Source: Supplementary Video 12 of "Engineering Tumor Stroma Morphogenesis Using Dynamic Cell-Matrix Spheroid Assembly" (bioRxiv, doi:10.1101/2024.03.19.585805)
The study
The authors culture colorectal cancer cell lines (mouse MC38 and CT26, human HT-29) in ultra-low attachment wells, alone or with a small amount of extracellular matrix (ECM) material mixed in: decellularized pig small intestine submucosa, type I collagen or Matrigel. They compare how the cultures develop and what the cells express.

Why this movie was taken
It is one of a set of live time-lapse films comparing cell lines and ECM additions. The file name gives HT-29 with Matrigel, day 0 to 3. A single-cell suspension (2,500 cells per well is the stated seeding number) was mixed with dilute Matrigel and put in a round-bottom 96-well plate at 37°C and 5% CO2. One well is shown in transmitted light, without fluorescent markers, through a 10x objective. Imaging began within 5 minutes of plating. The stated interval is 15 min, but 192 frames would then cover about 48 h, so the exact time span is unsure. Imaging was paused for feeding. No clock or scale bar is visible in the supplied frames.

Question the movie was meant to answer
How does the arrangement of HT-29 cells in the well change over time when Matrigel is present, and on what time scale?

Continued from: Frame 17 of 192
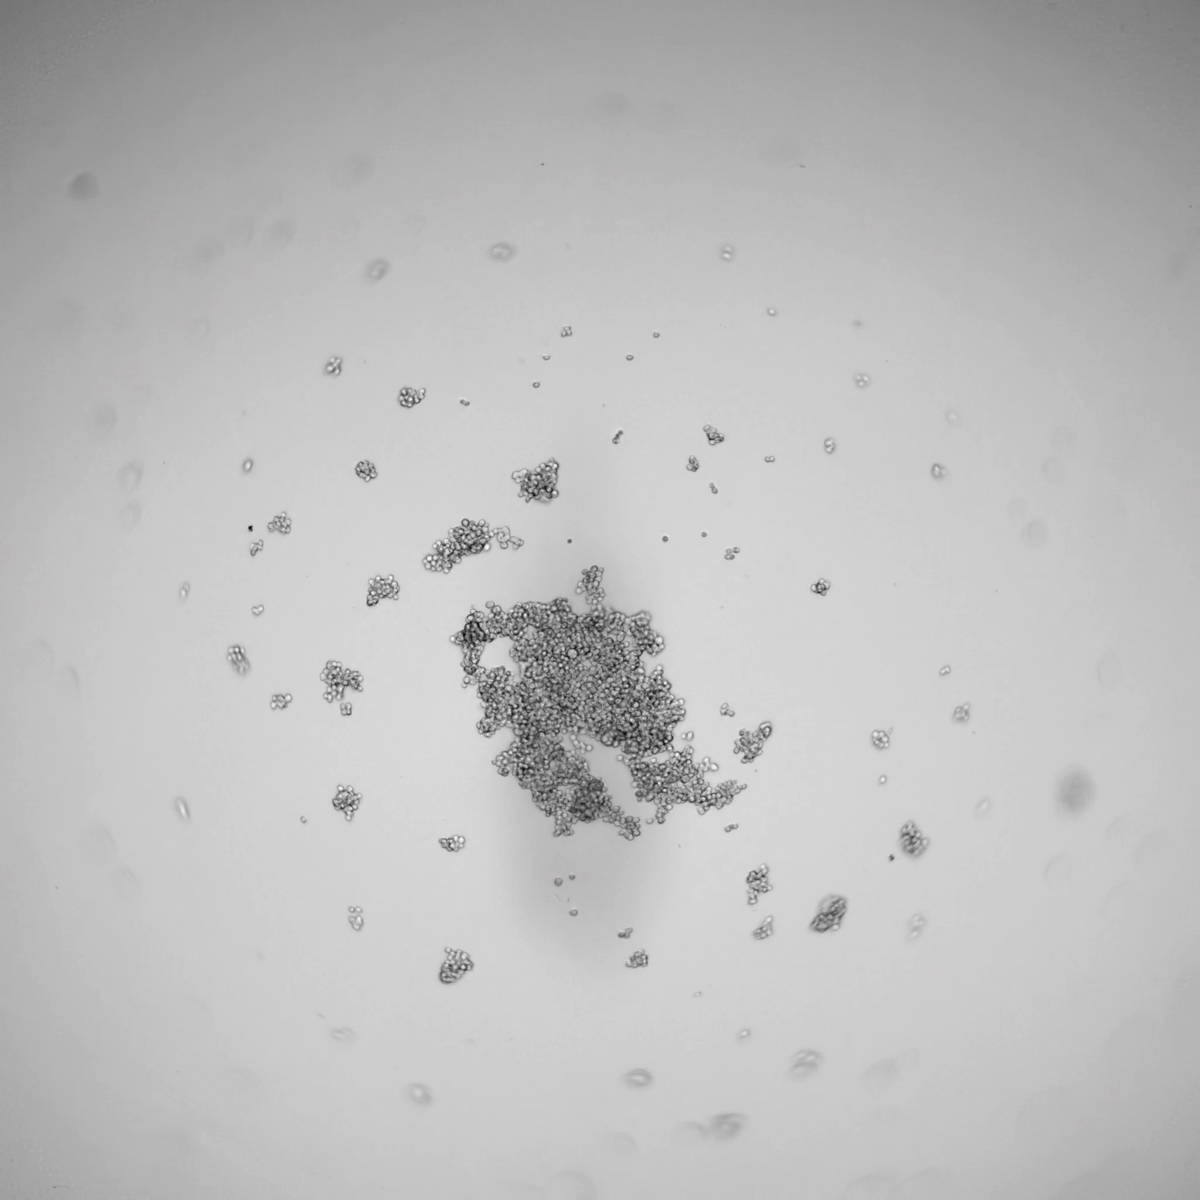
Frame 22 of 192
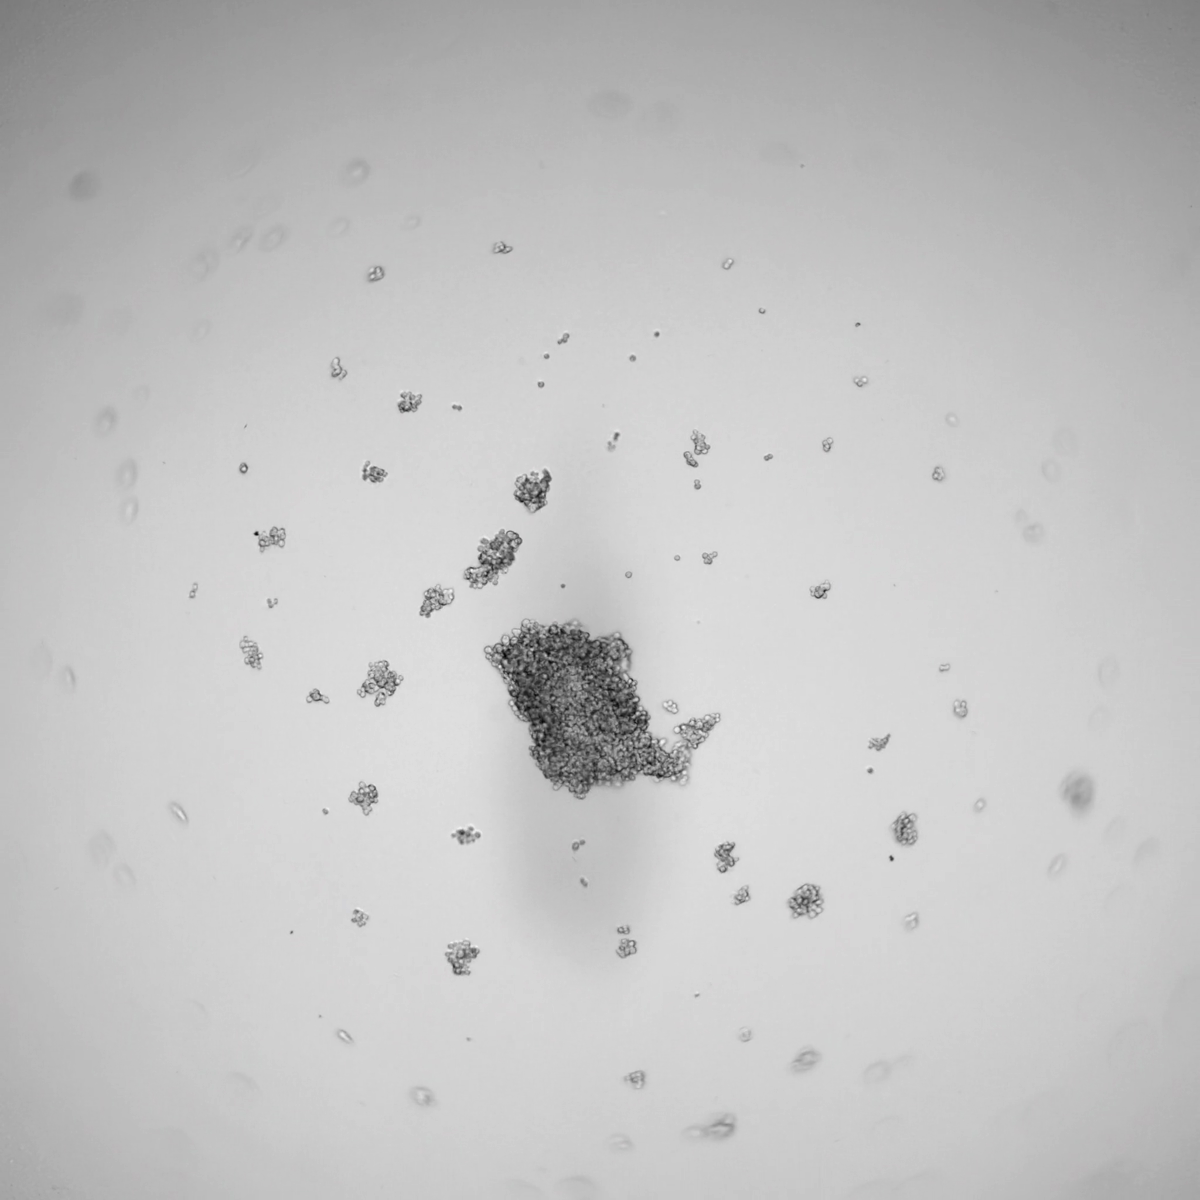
The HT-29 raft has become one continuous, contracting tissue, with contacts now forming faster than they fail. Over nominally 75 minutes its footprint shrinks to roughly half. The flank hole closes and the deep cleft zips shut from its inner end, rejoining the nearly isolated lower limb. Both are essentially gone by about the fourth interval, after which the body mainly tightens and darkens. With no comparable shedding, the cells are probably piling into several layers. Cadherin-linked actomyosin tension could drive this, since added contact replaces exposed edge; Matrigel-integrin bridging may help. The margin darkens most, suggesting that it thickens or curls inward.

The detached upper clump also draws in its trailing chain and compacts, again without attachment to the raft. Several slope clusters move centrally by a few cell diameters, so the earlier view that they barely advance no longer holds, and firm trapping by Matrigel looks less likely. One clump reaches the limb's tip, though touching is not yet fusion. Bumpy edges and visible cell outlines show that smooth compaction is still incomplete.

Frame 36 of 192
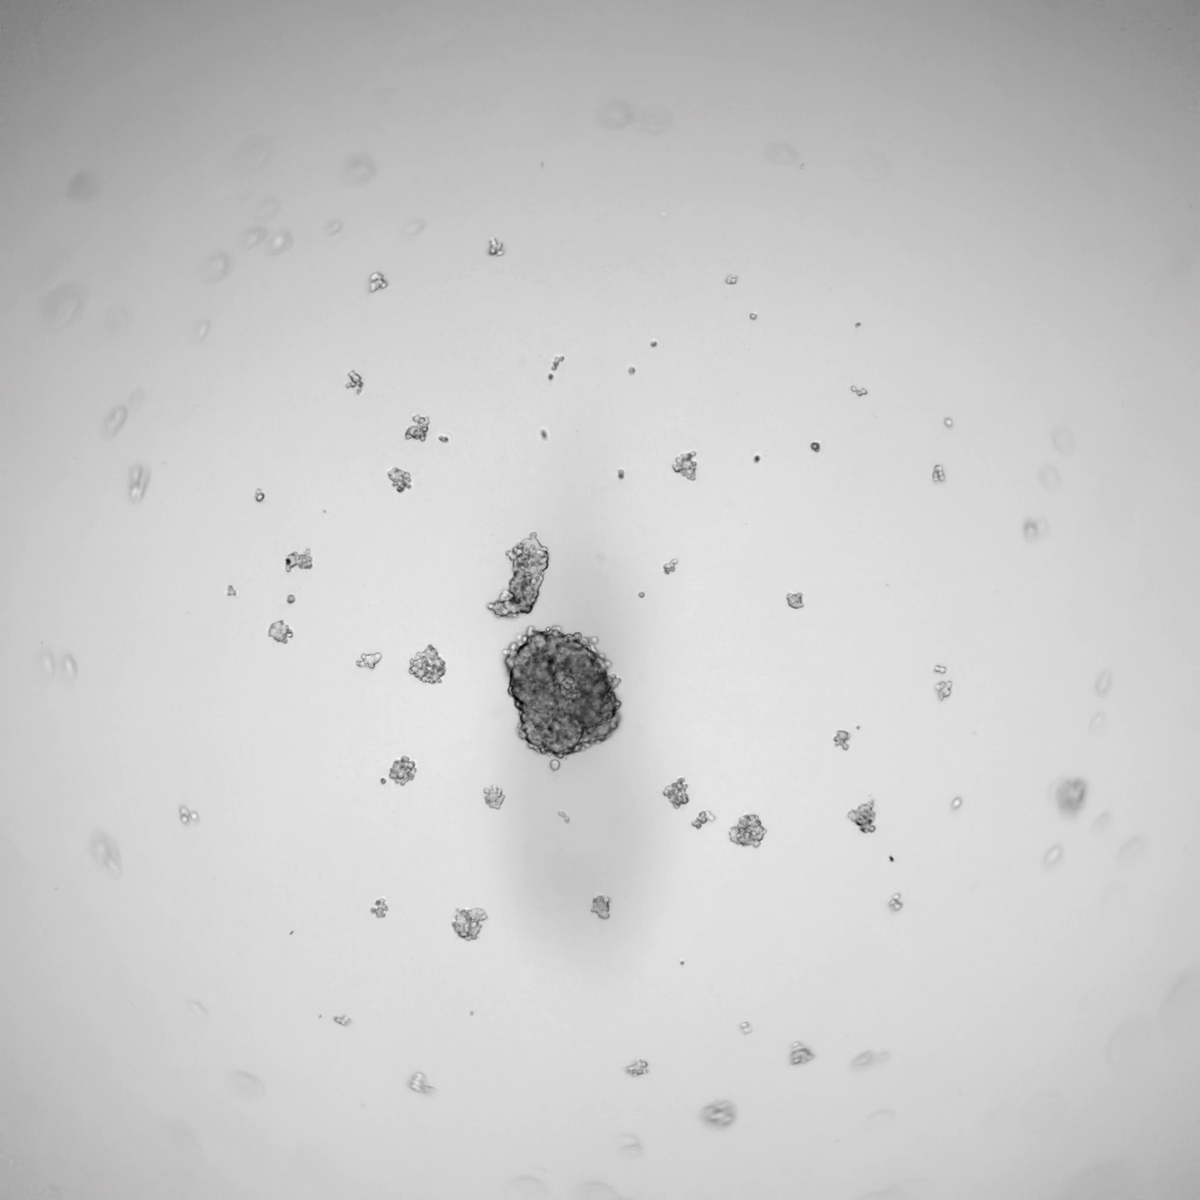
The HT-29 raft is now compacting into a spheroid: its cells are probably widening their mutual contacts until the tissue behaves like a cohesive body with surface tension. Over nominally 3.5 hours its footprint roughly halves again. The fastest change comes in the first five or so intervals, when the lower limb, with the clump that had reached its tip, folds against the flank and is absorbed. Slower rounding follows. Late on, interior cell outlines fade and a smooth dark contour appears at the edge, as expected if strengthening cadherin junctions and cortical actomyosin flatten cells together, while thickening also hides boundaries. Round cells remain outside this contour, perhaps weakly adherent, dividing or dying.

The three upper clumps meet end to end, then fuse into a bent rod that shortens and smooths but has not joined the spheroid. Its slower rounding suggests solid-like resistance to cell rearrangement. Slope clusters keep moving inward by several cell diameters, most still bumpy, so Matrigel is not fixing them in place.

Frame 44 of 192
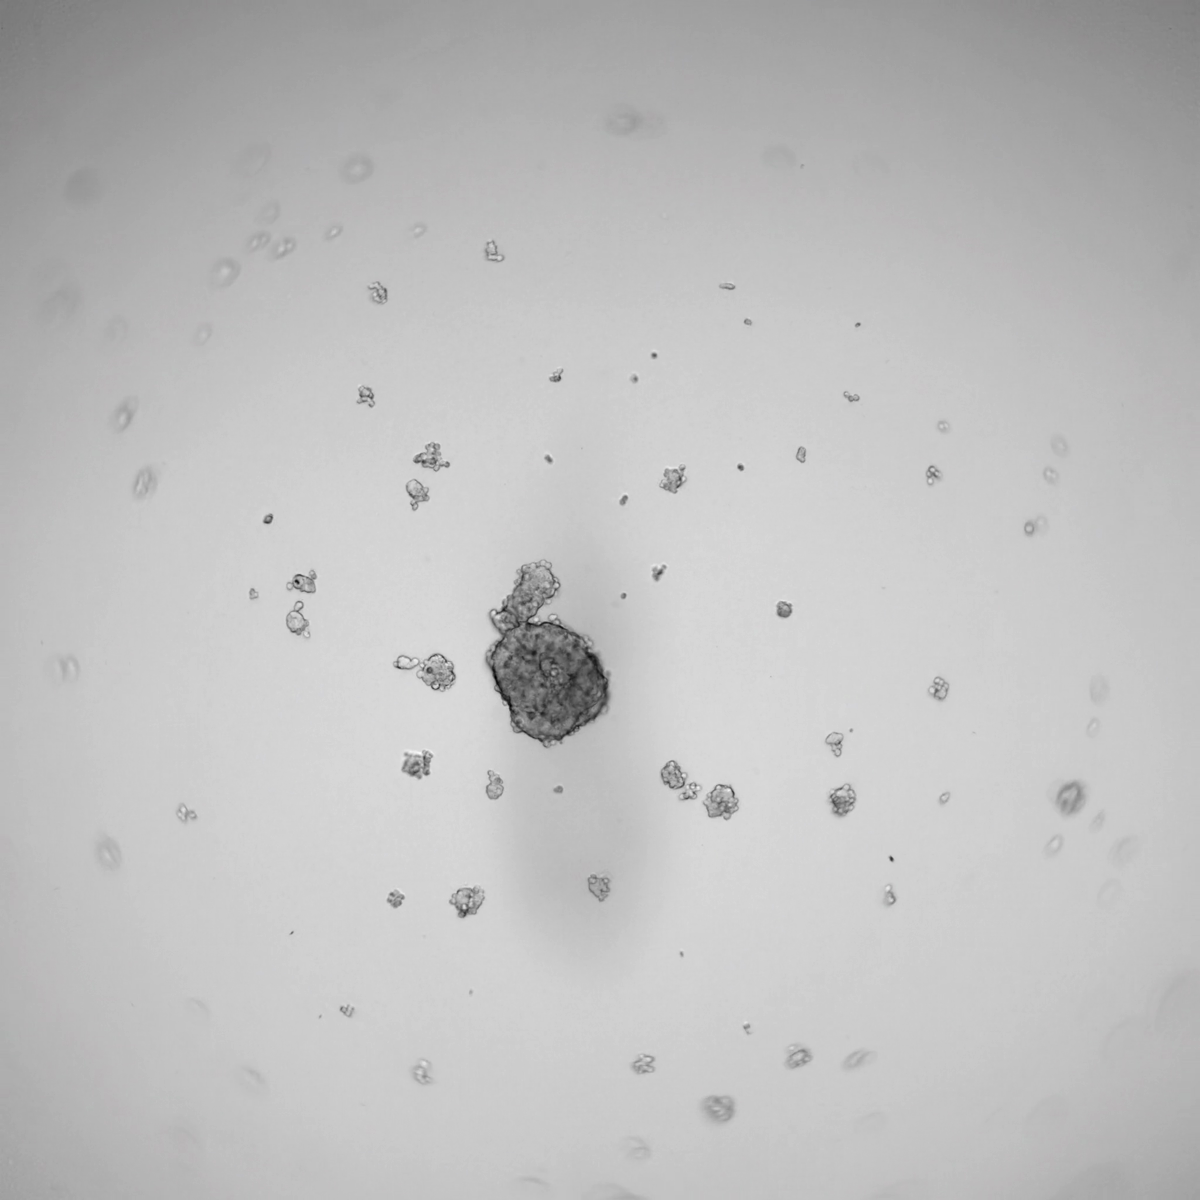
The HT-29 spheroid has now captured the rod-shaped clump, and cells at the meeting point are beginning to bond the two tissues. Over nominally two hours, the gap closes by about the fourth interval; the rod's bent foot then tucks in and the join widens. Both bodies were approaching before touching, so settling toward the bowl's low point probably brought them together, with adhesion taking over afterward. A clear neck and the spheroid's dark edge remain between them, so fusion is only starting.

The spheroid's footprint hardly changes, suggesting that fast compaction is over and its cells now resist further packing. The rod and several slope clusters acquire smoother contours and lose internal cell outlines, with round cells left protruding. Cadherin contacts and cortical tension probably drive this, as in the main body, so smoothing does not require the spheroid's size. The clusters still creep inward while some specks stay put, so this is not camera drift.

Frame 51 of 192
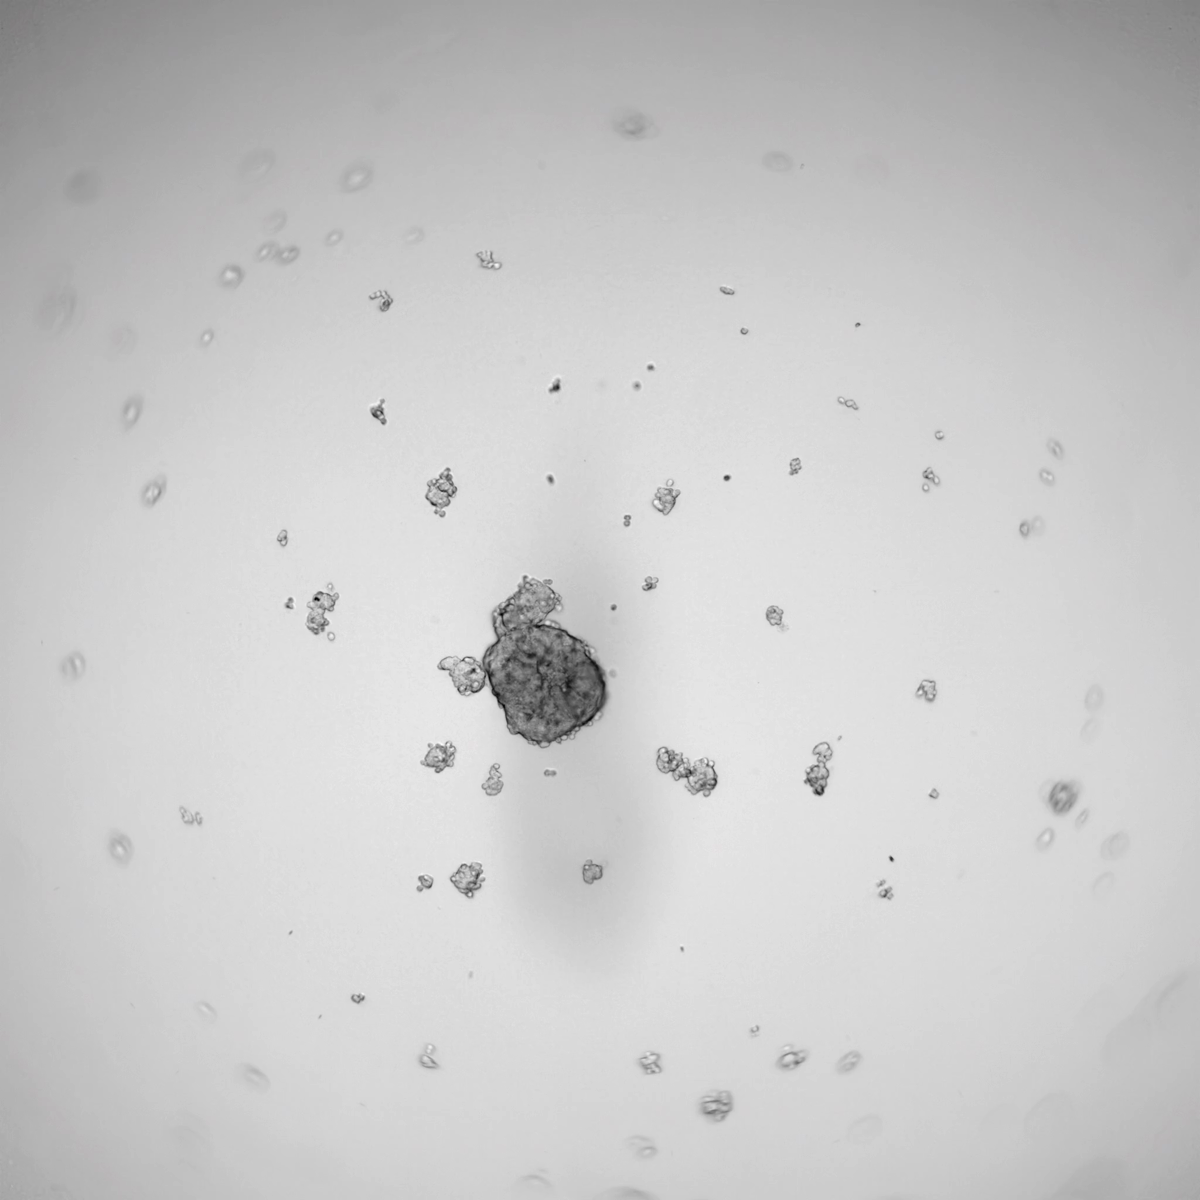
The HT-29 spheroid is now growing mainly by capture, while tissues already in contact fuse slowly. Over nominally 1.75 hours, the rod shortens and spreads along the spheroid's shoulder. Its cells are probably exchanging exposed edge for cadherin-bonded contact, but the notch and dark boundary persist, so the two tissues have not become one rounded body. This supports the earlier idea that compacted tissue resists cell rearrangement.

A clump beside the opposite end of that flank first draws in its small trailing group, then closes its gap and reaches the spheroid at the end; bonding cannot yet be judged. Elsewhere, at least three neighbouring pairs of clumps meet into irregular, still lobed aggregates, so contact comes faster than rounding.

Clumps on all sides continue inward, as expected from sliding down the bowl. Pull through invisible matrix is possible, but a few stationary specks offer no support for wholesale gel contraction. The main spheroid's footprint barely changes.

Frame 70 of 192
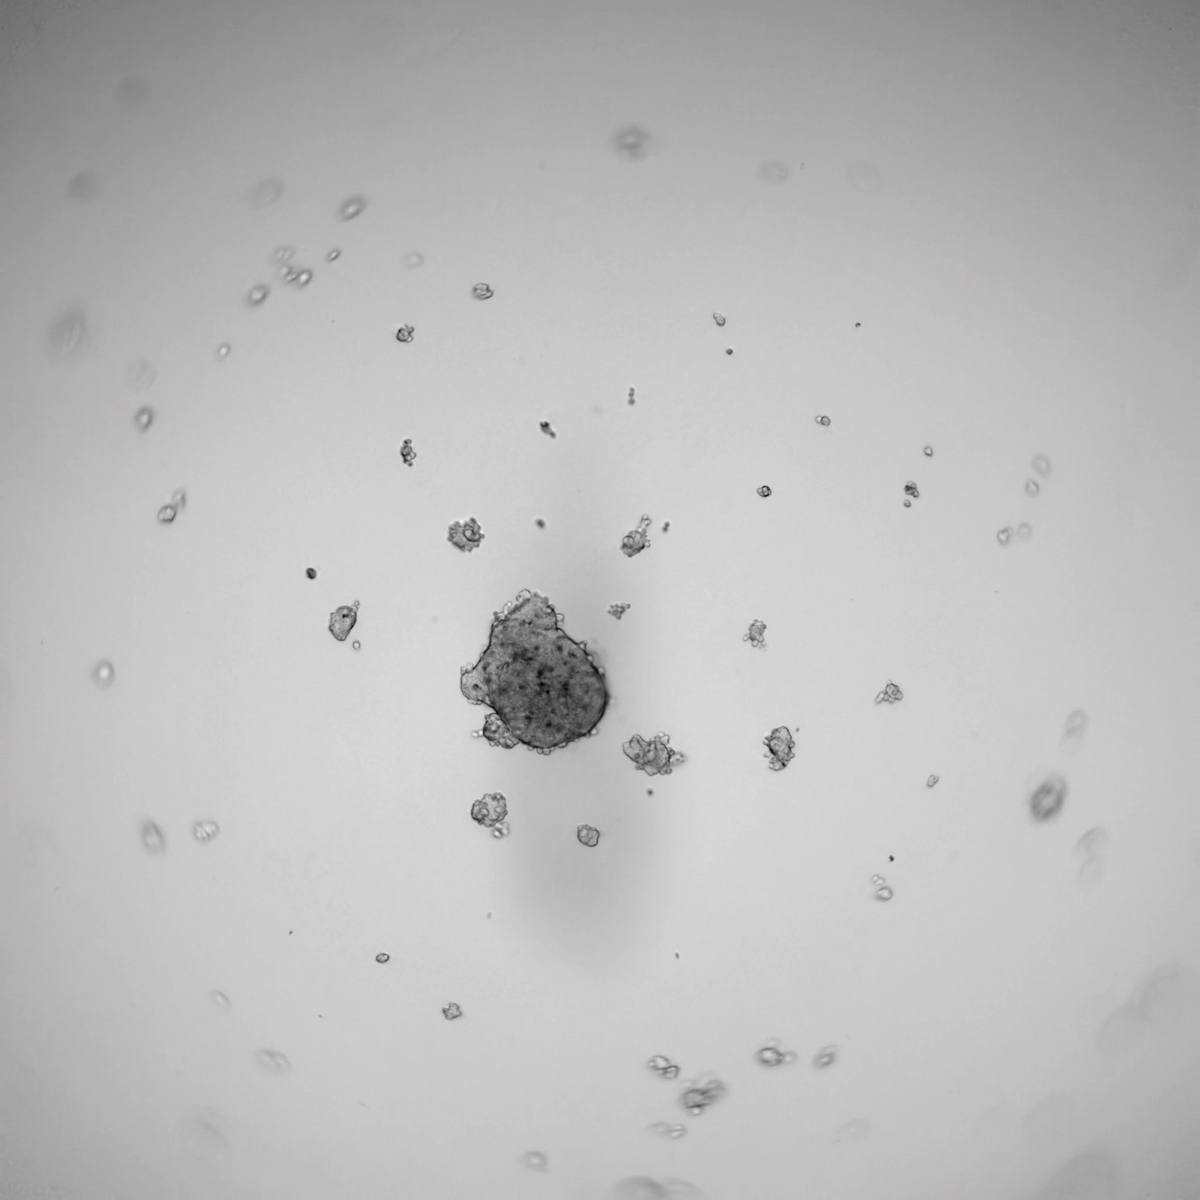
The HT-29 spheroid is absorbing its captured clumps as cells replace exposed edge with shared contact, probably through cadherin bonding and slow neighbour exchange. Over nominally 4.75 hours the rod broadens into a shoulder. The dark boundary beneath it fades into continuous tissue a little past the midpoint, about 5.5 hours after first contact, and its notch becomes shallower without disappearing. The flank clump, only touching before, has bonded: its narrow contact widens and the dark line there fades about 2.5 hours after contact, although the clump still stands out as a pale knob. Its faster bonding fits a small, less compact piece needing less rearrangement, though depth could hide a remaining seam. In both, bonding runs well ahead of rounding.

Two clumps farther down the same flank merge with each other, then reach the spheroid late and still look separate. Other aggregates off the spheroid also lose their lobes and tighten, so rounding is catching up with contact there.

The whole remains pear-shaped, so cells join locally faster than they remodel the whole tissue. Round cells persist at its margin, and outlying clumps keep moving inward.

